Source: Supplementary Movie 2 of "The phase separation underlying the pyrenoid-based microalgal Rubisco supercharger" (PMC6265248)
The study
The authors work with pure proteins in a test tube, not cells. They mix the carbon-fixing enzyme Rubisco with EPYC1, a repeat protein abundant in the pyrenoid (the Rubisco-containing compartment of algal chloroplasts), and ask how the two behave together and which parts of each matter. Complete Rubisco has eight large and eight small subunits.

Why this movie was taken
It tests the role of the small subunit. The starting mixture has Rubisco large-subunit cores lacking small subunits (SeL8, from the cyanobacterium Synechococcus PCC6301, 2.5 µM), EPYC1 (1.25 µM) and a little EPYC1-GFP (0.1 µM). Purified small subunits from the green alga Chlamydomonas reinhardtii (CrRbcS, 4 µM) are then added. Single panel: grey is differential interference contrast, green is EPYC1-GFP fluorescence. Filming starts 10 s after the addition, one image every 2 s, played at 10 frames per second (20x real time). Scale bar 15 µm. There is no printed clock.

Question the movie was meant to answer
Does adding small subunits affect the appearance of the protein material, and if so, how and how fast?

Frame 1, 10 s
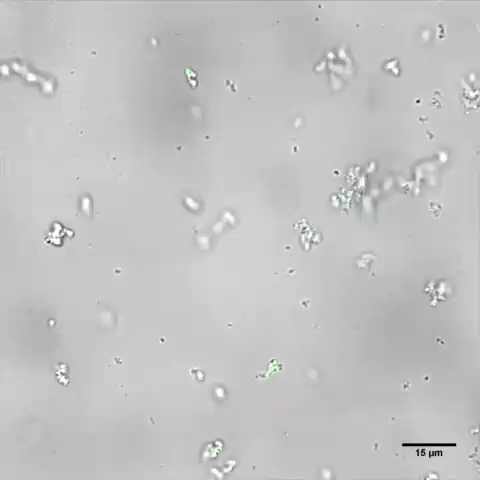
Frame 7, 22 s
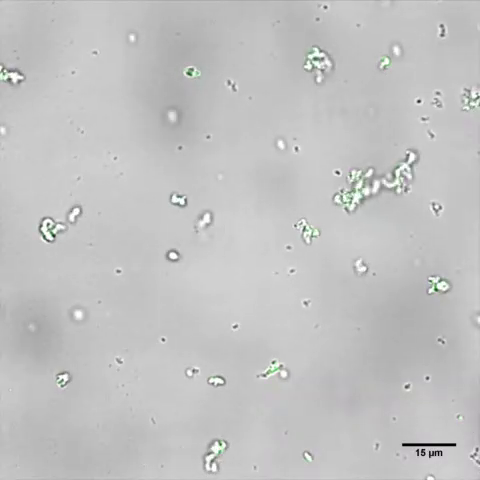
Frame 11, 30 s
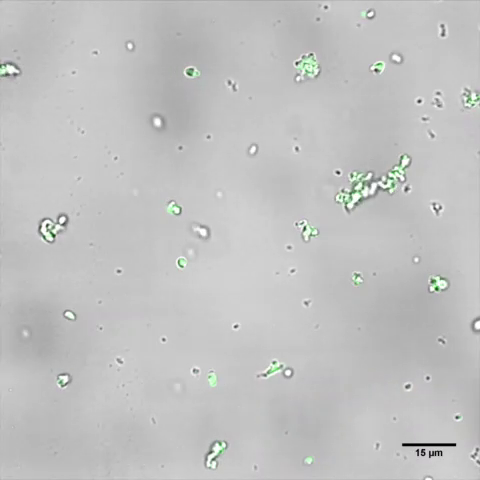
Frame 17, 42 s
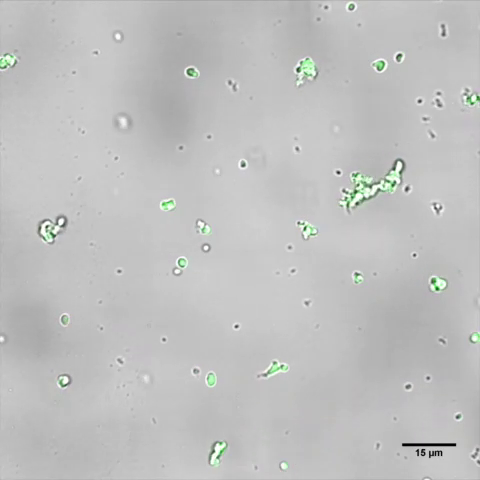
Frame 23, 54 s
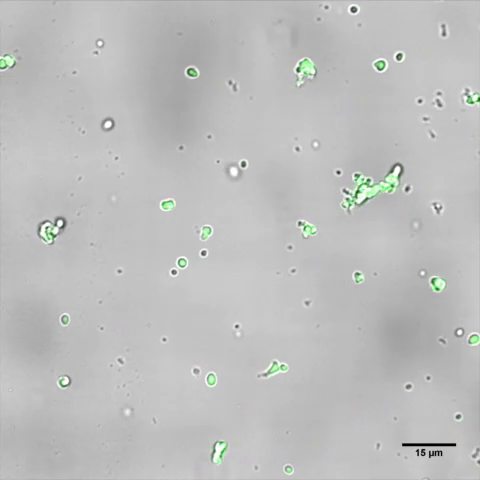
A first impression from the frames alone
Preformed Rubisco-core/EPYC1 aggregates melt into liquid in place, without first dissolving and re-forming as droplets. Seen: each cluster keeps its position while its grains blend, its lobes merge and its outline smooths. No resting cluster disappears, and no crop of new droplets forms around one. Inference: small subunits enter the aggregate, dock on cores already held there and make its bonds exchangeable, so the material changes state without passing through the dilute phase. In this mixture the small subunit would then act as a switch between sticky solid and fluid. The movie has no buffer-only control and no view of docking, so the cause is not shown.

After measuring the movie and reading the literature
Rubisco-core clumps smooth without visibly dissolving first
In this movie all nine followed clumps of incomplete Rubisco and its linker protein became smoother or rounder without first vanishing after small subunits were added, which the source paper already shows with a control that stays grainy.

Two tests that the claim needs cannot be passed with this movie. Conservation of material would need 3D volumes; the stand-in, green signal around 20 resting objects, is inconclusive: higher at frame 82 than at frame 17 in 10 of 20, and falling after frame 41 in 16 of 20, most in dim objects, where halos also change as in defocus. And no movie shows the buffer control; it exists only as figure panels.

What is seen is narrower than the first reader's title but sound. Clumps of Rubisco large-subunit cores with EPYC1 start grainy and branched. All nine tracked clusters become smoother or rounder, also when counted only from frame 17, when most are in focus. In the network form factor goes from 0.29 to 0.51, in the compact cluster from 0.68 to 0.94. Several had done much of their rounding before then, while still landing. None of the nine vanishes, and 44 of 46 resting objects last to the end; the same test does register losses among moving objects. Of 13 green objects that join later, 12 are preceded by a moving blob; one, about 7 um from the right cluster, could not be traced. One of the three clusters named as resting moved about 9 um before landing, so 'in place' holds only after landing. One floating body examined closely was smooth-lobed before it landed and then fused.

The cause is shown by the paper, not the movie. Supplementary Fig. 6a follows what appears to be this very network, above a clump without small subunits that stays grainy for 120 s; 6b repeats the buffer control and 6c puts small subunits in the pellet. Fig. 4e appears to follow the right cluster. The text concludes that small subunits entered and restored normal morphology.

The mechanism remains untested. A 'sticky solid' is not a good description for EPYC1, whose fluorescence recovers quickly in core clumps, and the clumps are reversible by salt. But the bleach circle covers the clump, so core mobility is unknown. Covering a sticky core surface, freeing jammed cores, or partial turnover through solution all remain possible.

The nearest work opened is the source paper itself; what is left over is a count, for nine clusters in one movie, that they persist while smoothing. Solid-to-liquid changes in other complexes were seen only as abstracts. The finding is ordinary in the sense that the authors made and controlled it, and it is scored low.

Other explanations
1. Whole clumps dissolve and droplets grow from solution: 0 of 9 clusters vanish, 12 of 13 new green objects are preceded by a moving blob. About 0.05. One untraced droplet near the right cluster is compatible with it.
2. Partial turnover through solution within persisting clumps: not excluded; EPYC1 exchanges fast and green falls late in 16 of 20 objects. About 0.3 as a contributor.
3. Buffer, dilution or time: the no-CrRbcS panels stay grainy. About 0.03.
4. Focus or landing only: real in the first ~10-17 frames and affects the early form factors; lobes still merge in focus later. About 0.05 as the whole cause.
5. Wetting of glass: may hold the network and wedge out of round; one floating body followed closely was smooth-lobed before it landed (1 of 1). About 0.05 as main cause.

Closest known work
PMC6265248 (opened) is the nearest: same experiment, apparently the same clusters, same conclusion that small subunits enter. Left over: only the explicit count that clumps persist while smoothing.
PMC9825591 (opened, passages): EPYC1 binds small subunits, complexes in the dilute phase; no clump conversion in the passages read.
PMC7726157 (opened, passages): EPYC1 plus algal small subunit condenses hybrid Rubisco in plants; no clump conversion in the passages read.
PMC8580825 (opened, searched for cores without RbcS, no match).
Not opened, abstracts only: PMC12977053 (enzyme turns solid polyelectrolyte complexes liquid-like), PMC8811844 (trapped FUS condensates released by heating), PMC9860449 (karyopherin reverses aberrant phase transitions).

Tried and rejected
Green signal as a test of mass: my first reading, from two clusters, was that it does not fall; measured over 20 objects it rises in 10 and falls in 10 from f17, and falls in 16 of 20 after f41, so that claim is withdrawn. Tracing of all 30 final objects to early frames has doubtful links and is replaced by a check. Segmentation in a check gave no output; boxes in checks were misplaced except for the network. DIC volume was not attempted.

